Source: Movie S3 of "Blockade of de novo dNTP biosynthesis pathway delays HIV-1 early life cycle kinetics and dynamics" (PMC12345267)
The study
The authors use inhibitors of ribonucleotide reductase, the key enzyme of de novo dNTP synthesis, to lower cellular dNTPs and test what this does to HIV-1 reverse transcription and the viral core.

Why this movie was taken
It is a capsid integrity assay in living CHOpgsA-745 cells treated with the inhibitor COH29 (25 µM in the text). Cells were infected with VSV-G pseudotyped dual-labelled HIV-1. iGFP (green) is a fluid-phase marker, partly inside the core and partly in the surrounding virion fluid; it can escape if the compartment holding it opens. mRuby3-Integrase (red) marks the viral complex. Blue is presumably the NucSpot650 nuclear dye. Right: merge, scale bar 5 µm. Lower left: iGFP and mRuby3-IN alone, scale bars 3 µm. Upper left: plot of mean particle intensity (red, left axis; green, right axis), fully drawn in both frames seen. Wide-field, deconvolved z-projections, nominally every 3 min; clock 0:00 to 122:27 (min:s).

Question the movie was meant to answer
In COH29-treated cells, does a particle's green signal change relative to its red signal over about 2 h, and if so when?

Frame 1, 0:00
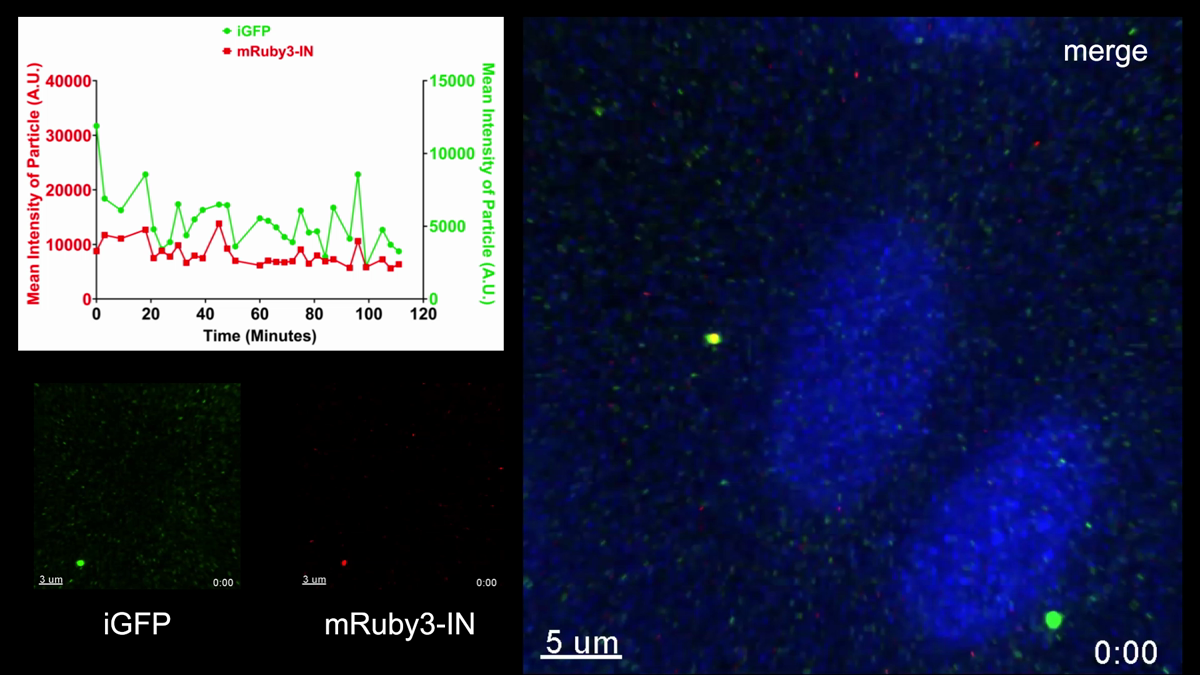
HIV-1 particles have been placed on CHOpgsA-745 cells, which lack the glycosaminoglycans that virions often stick to nonspecifically. VSV-G normally takes virions into endosomes, where acid triggers fusion and releases the core into the cytoplasm. From other work, the core then imports dNTPs through capsid pores while reverse transcriptase copies the RNA genome inside, and the growing DNA is thought to help break the capsid open. By blocking ribonucleotide reductase, COH29 should starve that synthesis, so the movie probes whether the core still opens, and when.

The labels should separate two steps: fusion releases iGFP from the virion fluid, leaving a dimmer core-trapped fraction, and loss of core integrity releases that remainder. mRuby3-IN should stay with the viral complex.

At 0:00 one particle carries both labels, about 4 µm from the nearest nucleus in projection, and is probably the one in the single-channel panels. If it is also the plotted particle, its iGFP starts at the trace's highest value, near 12,000, with mRuby3-IN near 9,000 on a separate scale. This fits a virion still holding its fluid-phase iGFP, probably before fusion, though without a membrane marker it could be on the surface or in an endosome. A second particle beside the lower nucleus shows iGFP without obvious mRuby3-IN, so it cannot be followed by the same ratio.

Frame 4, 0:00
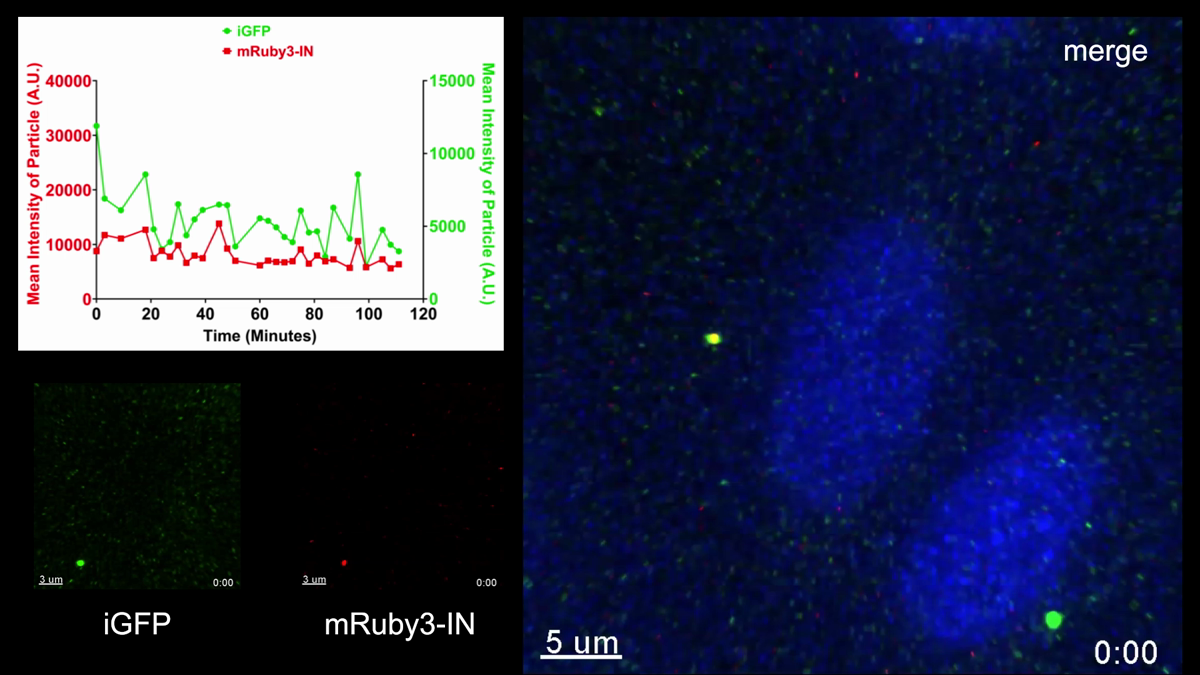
The virus and cells have not visibly changed, because the clock still reads 0:00 and this is the same time point held on screen. The dual-labelled particle keeps both iGFP and mRuby3-IN at the same distance from the nucleus, and the iGFP-only particle also stays put. This stillness therefore says nothing about how stable the core is, or whether the virion is tethered or confined in an endosome. It only fixes the starting state against which any later loss of iGFP relative to mRuby3-IN must be judged.

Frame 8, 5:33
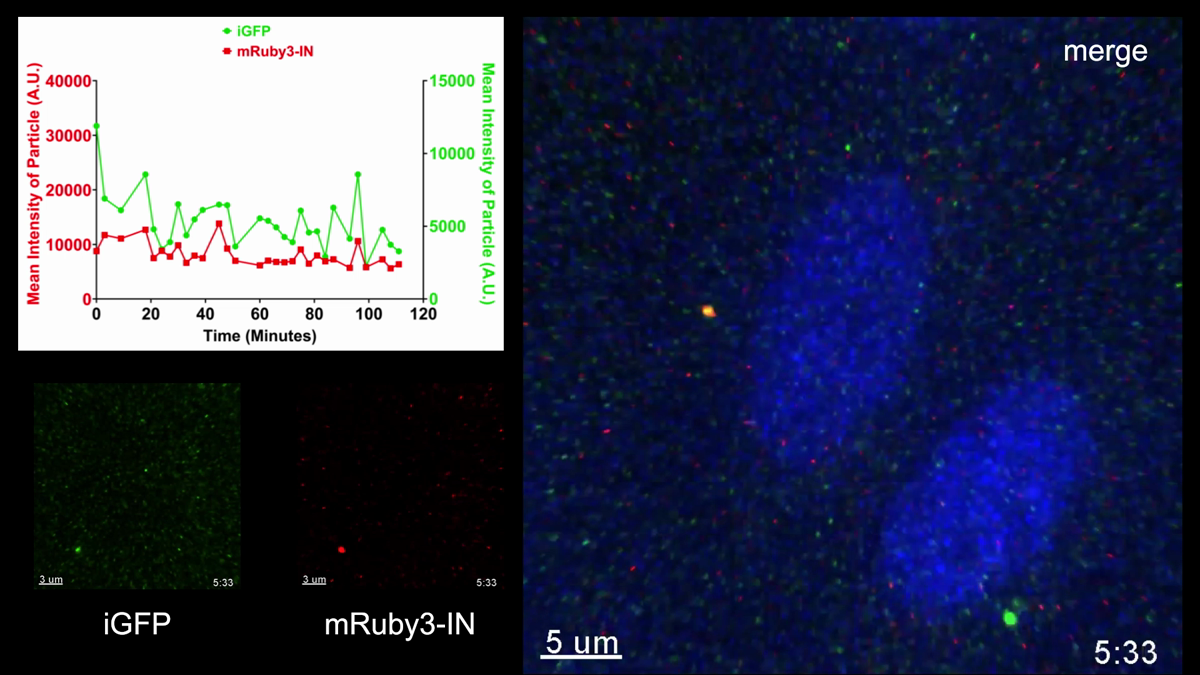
The dual-labelled virion has lost much of its iGFP while keeping mRuby3-IN, most simply because it has fused and its fluid-phase iGFP has escaped into the cytoplasm. Its spot is fainter in the iGFP panel but remains clear in the mRuby3-IN panel. The plot appears to count images at 3 min each, so its second point, at 3 min, is this image: iGFP falls from about 12,000 to 7,000 while mRuby3-IN rises from about 9,000 to 12,000, so losing focus or the whole particle is unlikely. The iGFP that remains may be trapped in a closed core, so this is not yet core opening. Other work cautions that partial release can instead come from incompletely matured virions whose iGFP is still joined to Gag (PMC3739801).

Acid quenching of iGFP in an endosome could look similar, and nothing here marks membrane or pH. Some of the shift may be technical, since background specks in the mRuby3-IN channel also increase.

The iGFP-only particle still saturates the display, so it cannot test for bleaching. It has shifted almost 3 µm relative to its nucleus, whereas the dual-labelled one moved only about 1 µm relative to its neighbouring nucleus.

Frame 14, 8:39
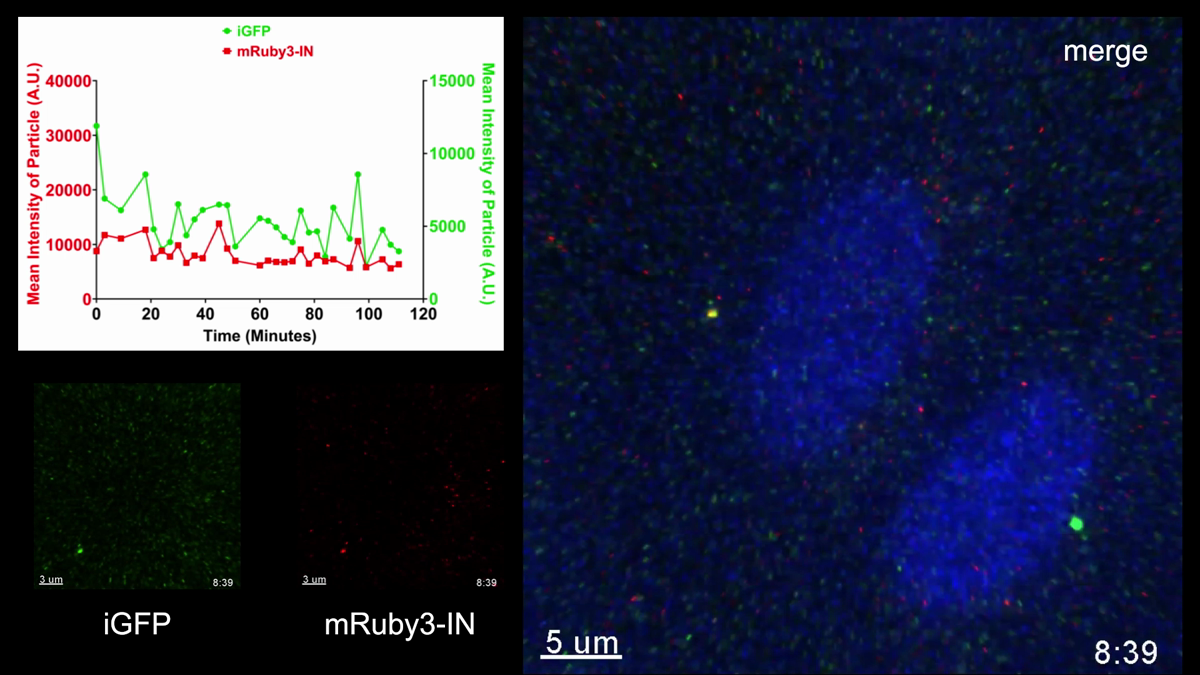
The dual-labelled virus complex still holds its remaining iGFP, so nothing here indicates that the core has opened. Opening should remove iGFP and spare mRuby3-IN, but here the iGFP spot is as bright as at 5:33 while mRuby3-IN is smaller and about a third weaker, moving the balance back toward iGFP. The plot, whose points follow image order, has no value for this image, so only the pictures can be used. A weaker mRuby3-IN is more likely a fluctuation in focus or detection than integrase loss, and that variability makes the earlier fusion reading more tentative. The complex moved only about 0.3 µm, so it may be tethered or confined.

The iGFP-only particle near the end of the lower nucleus is gone, and one lies on that nucleus's flank about 7 µm away, while the nucleus barely shifted. If it is the same particle, such a displacement in 3 min suggests an endosome carried along microtubules or loose drift outside the cell. It could equally be a different particle coming into view.

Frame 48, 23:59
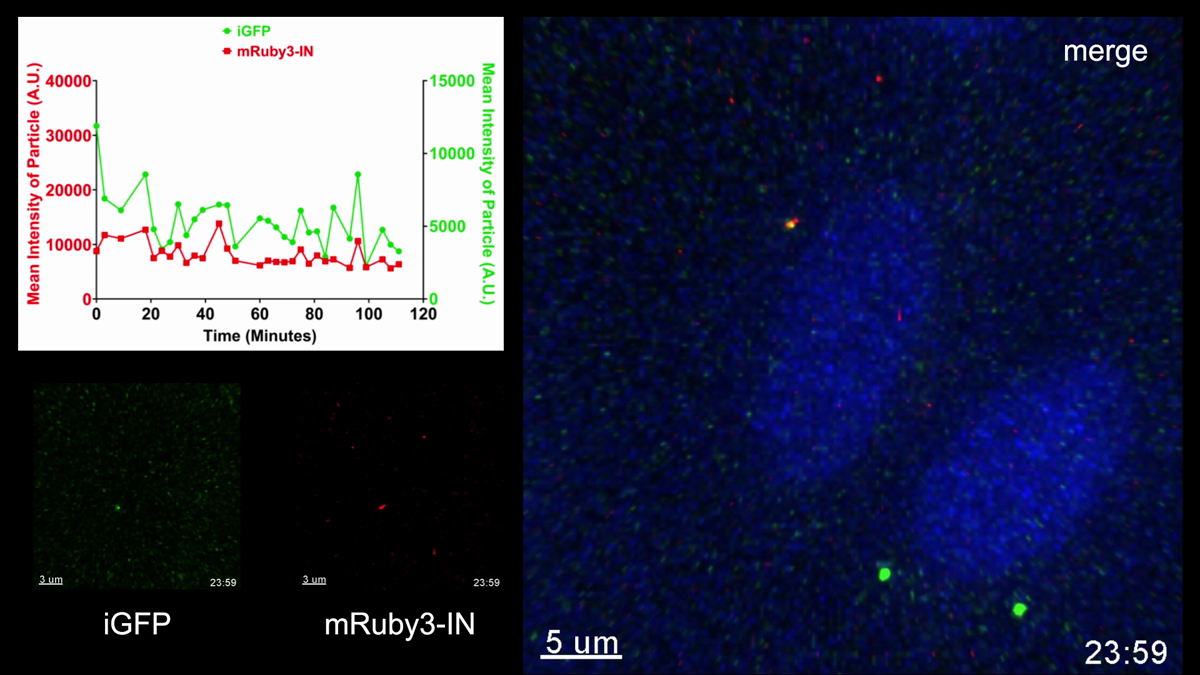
The dual-labelled virus complex has travelled about 7 µm in 15 minutes along the flank of the upper nucleus and now lies about 2 µm from its end, still carrying mRuby3-IN and some iGFP, so there is no core opening yet. It advanced 1–2 µm per interval in a fairly consistent direction, which weakens my suggestion of tethering. The upper nucleus shifted only about 1.4 µm and the other way, so cell movement does not explain the run. Intermittent microtubule transport is likely, of either an endosome or a released core.

Its brightness swings in both labels. mRuby3-IN is weak at 14:47 and 17:48 while iGFP persists, then both are bright at 20:54, where the plot puts iGFP near 8,600 and mRuby3-IN near 12,800. At 23:59 both are lower together, near 4,800 and 7,700, so their ratio hardly changes. Opening should remove only iGFP, and escaped iGFP could not have produced the rise at 20:54, so these swings are probably focus or detection.

At least two bright iGFP-only particles now move around the lower nucleus.

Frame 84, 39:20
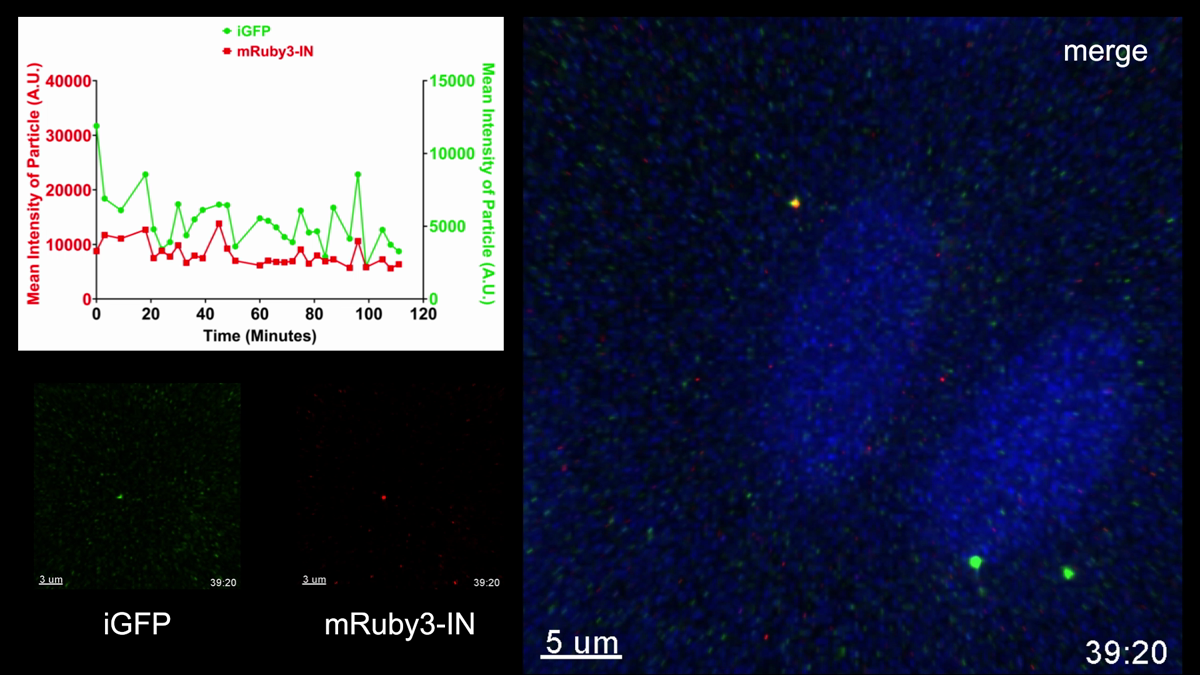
The dual-labelled virus complex has regained iGFP, so its intervening dip was not core opening. iGFP is weak beside mRuby3-IN at 27:02 and 30:08, near 3,400 and 3,900 in the plot, then stronger from 33:12 through 39:20, at about 6,500, 4,500 and 5,500. The plot's points, counted at 3 min per image, run one interval behind the clock. Because lost fluid cannot refill a core, some iGFP must have been retained and only poorly detected, probably through focus, or reversibly quenched if the complex sat in an acidic endosome. A core still closed at 39 min would fit slowed reverse transcription under COH29, but one particle cannot show that.

The complex's directed run has ended. It now shifts back and forth in steps of up to 2 µm, about 2–3 µm from the end of the upper nucleus, as if perinuclearly confined or pausing, in an endosome or as a released core.

Two iGFP-only particles stay bright and mobile near the lower nucleus.

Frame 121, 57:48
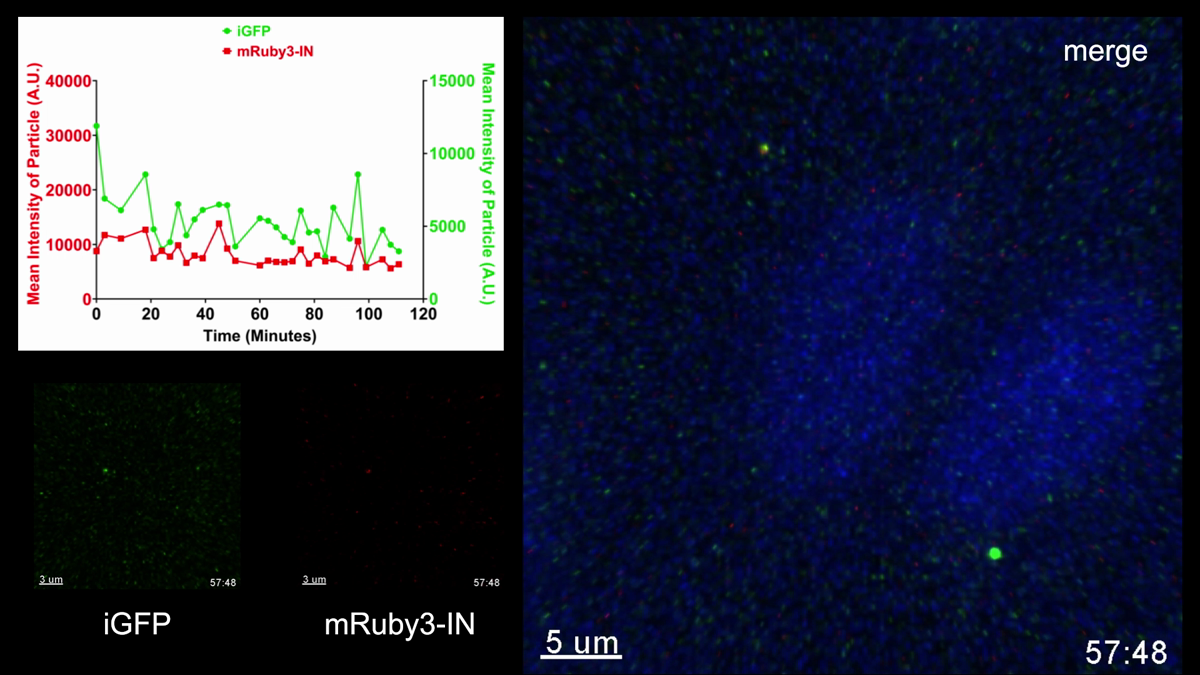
The dual-labelled virus complex has still not shown a lasting loss of iGFP, so its core has probably not opened by 57:48. It carries both labels through 51:39, then iGFP falls at 54:42, from about 6,500 to 3,700 in the plot, with mRuby3-IN clear, the direction expected of opening. But a faint iGFP spot remains, and at 57:48 iGFP is brighter again while mRuby3-IN has become faint. Escaped iGFP would not return, so this is probably another focus or detection dip, or reversible acid quenching. The plot has no points for 57:48.

The complex moves nearly 4 µm, to about 6 µm from the upper nuclear edge, twice its distance at 39:20. That nucleus stays in place and only the lower one shifts, by about 2.5 µm, so this is real movement away from the nucleus. mRuby3-IN reaches slightly beyond iGFP at 48:35, probably because the complex moved between channel exposures.

Near the lower nucleus, two iGFP-only particles come within about 1.5 µm at 45:32 and part; one then dims at 51:39 and is at most barely detectable afterwards. It may have fused, been quenched or left focus; without mRuby3-IN, these cannot be separated.

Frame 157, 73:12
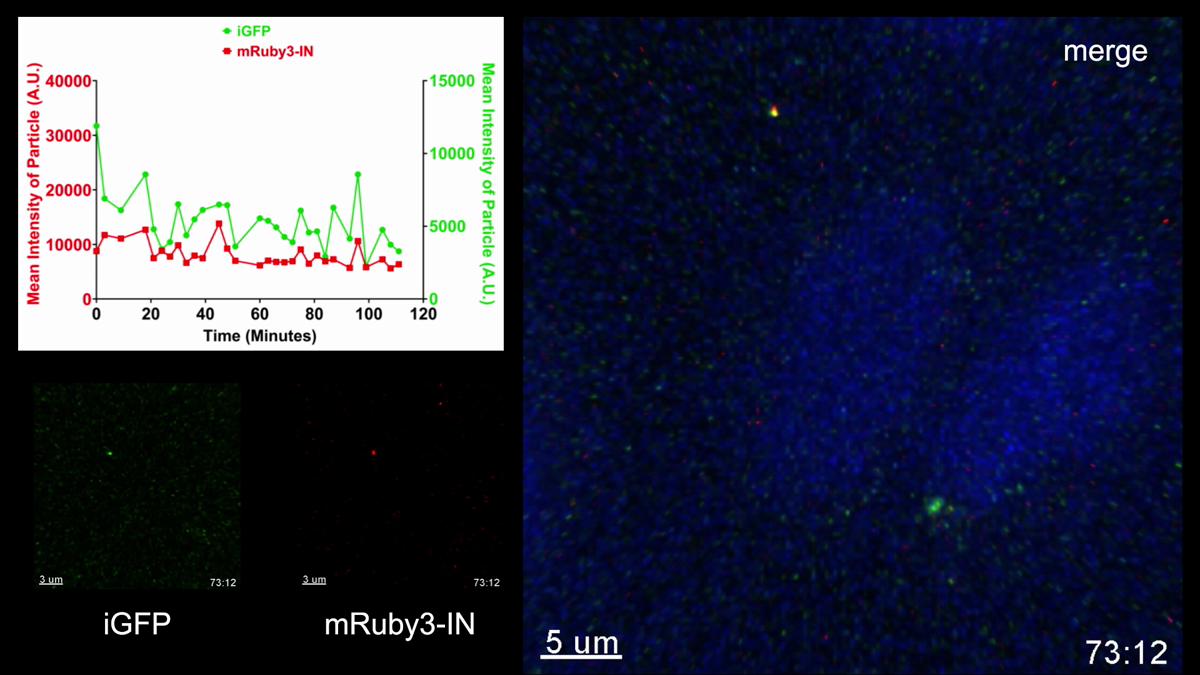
The dual-labelled virus complex still shows no lasting core opening at 73:12. Its mRuby3-IN, faint at 57:48, is clear again from 60:54, which rules out integrase loss, and iGFP stays detectable throughout. The balance favours mRuby3-IN at 60:54, then shifts back toward iGFP by 73:12 in the pictures. The plot instead has iGFP easing from about 5,600 to 4,400 between 63:58 and 73:12 with mRuby3-IN nearly flat. A slide this small, not followed by the pictures, is within the scatter and is not evidence of leakage.

The complex makes a 3.7 µm step between 57:48 and 60:54, its largest so far, then moves 1–2 µm at a time. It ends nearly 8 µm from the upper nuclear edge, while that nucleus barely moves. Intermittent transport away from the nucleus is plausible, by a core or an endosome.

The remaining iGFP-only particle changes more: compact and bright through 60:54, it dims and spreads into a hazy patch by 70:07, then partly brightens at the nuclear tip. Freed iGFP would disperse through cytoplasm within seconds, so a lingering patch is more likely a particle moving vertically out of focus, or several in an endosomal cluster. The upper nuclear edge has also softened since about 40 min, so focal drift may contribute, although the dual-labelled complex stays sharp.

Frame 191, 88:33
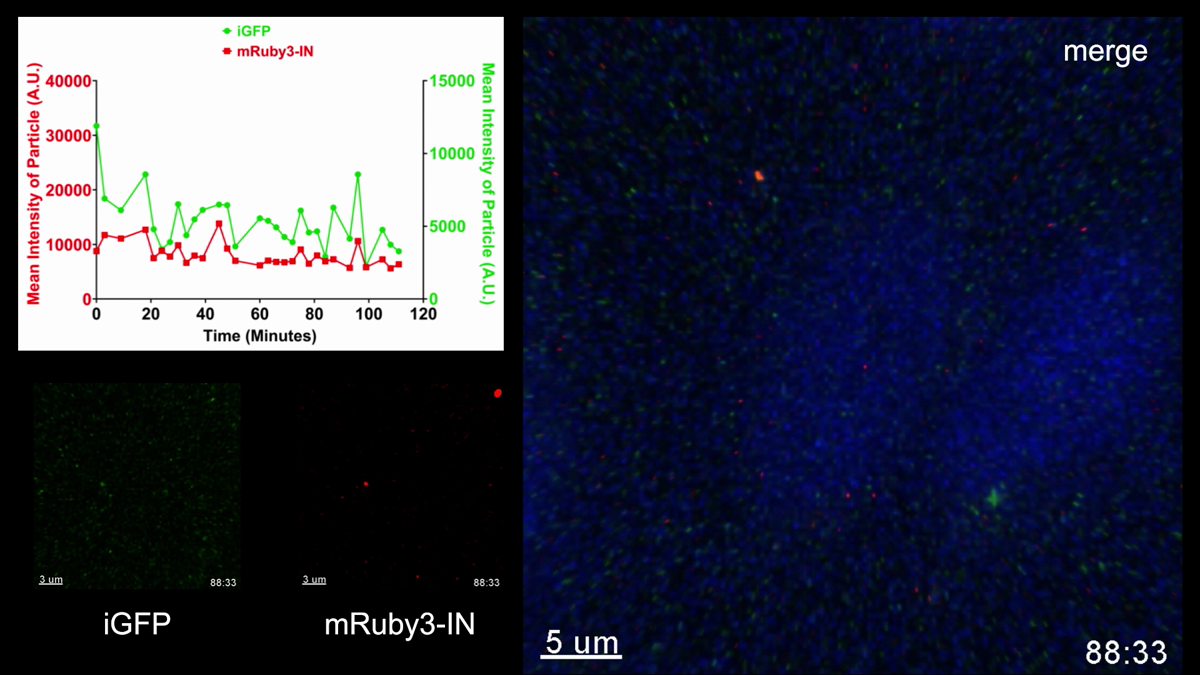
The dual-labelled virus complex still shows no established core opening, although at 88:33 it again has the pattern opening would produce: mRuby3-IN clear, iGFP barely above background. Its iGFP is strong at 79:21, weaker at 82:23, somewhat recovered at 85:27, then faint. With the one-interval offset, the plot gives about 6,100, 4,600, 4,700 and 2,900, broadly matching, and the next plotted point is back near 6,000. This latest loss is therefore probably another detection dip or reversible quenching, and the core or virion probably still holds some iGFP.

The complex steps about 3 µm between 85:27 and 88:33, well above its usual 1 µm in this interval, while the nuclei shift much less. It has come from nearly 8 to about 5–6 µm from the upper nuclear edge since 73:12. A short microtubule-driven run is plausible, of a core or an endosome.

At the lower nuclear tip, the iGFP-only patch stays hazy, fitting clustered or out-of-focus particles rather than freed iGFP. An mRuby3-IN-channel spot over that nucleus at 85:27 lasts one time point, so it is not evidence of nuclear entry.

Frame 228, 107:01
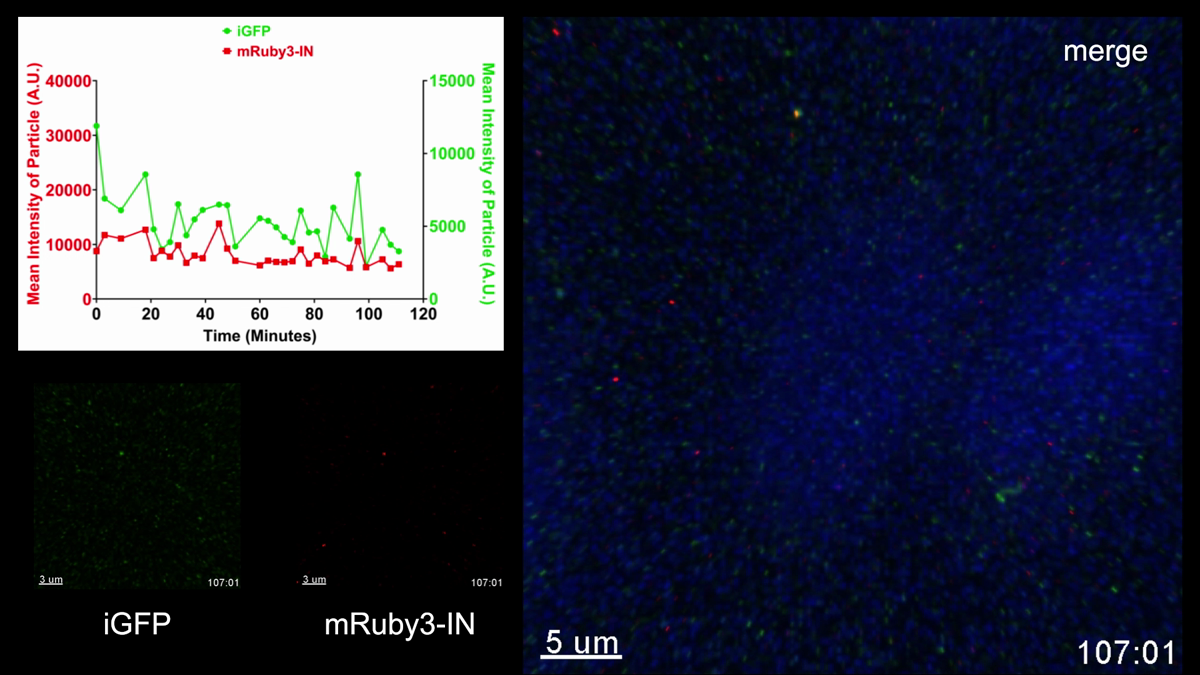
The dual-labelled virus complex again regains iGFP after the 88:33 loss, so that dip was not core opening, and the core or virion still holds iGFP at 107:01. iGFP is strong at 91:37, then both labels nearly vanish at 94:43 and return together. Both are bright at 100:50. Opening should remove only iGFP, so these joint changes point to focus or detection. At 103:56 iGFP is faint beside a clear mRuby3-IN, but both are detectable again at 107:01.

With the one-interval offset, the plot has no value for 94:43, and its 96-min peak, near 8,600, matches 100:50. The iGFP-only patch at the lower nuclear tip also sharpens at 100:50, suggesting field-wide focus changes.

The complex moves in uneven steps of 1–3 µm, ending about 4–5 µm away, and farther from the upper nucleus, at about 7 µm from its edge, while the nuclei shift little. This fits intermittent, two-way microtubule transport of a core or endosome, and gives no sign of nuclear entry.

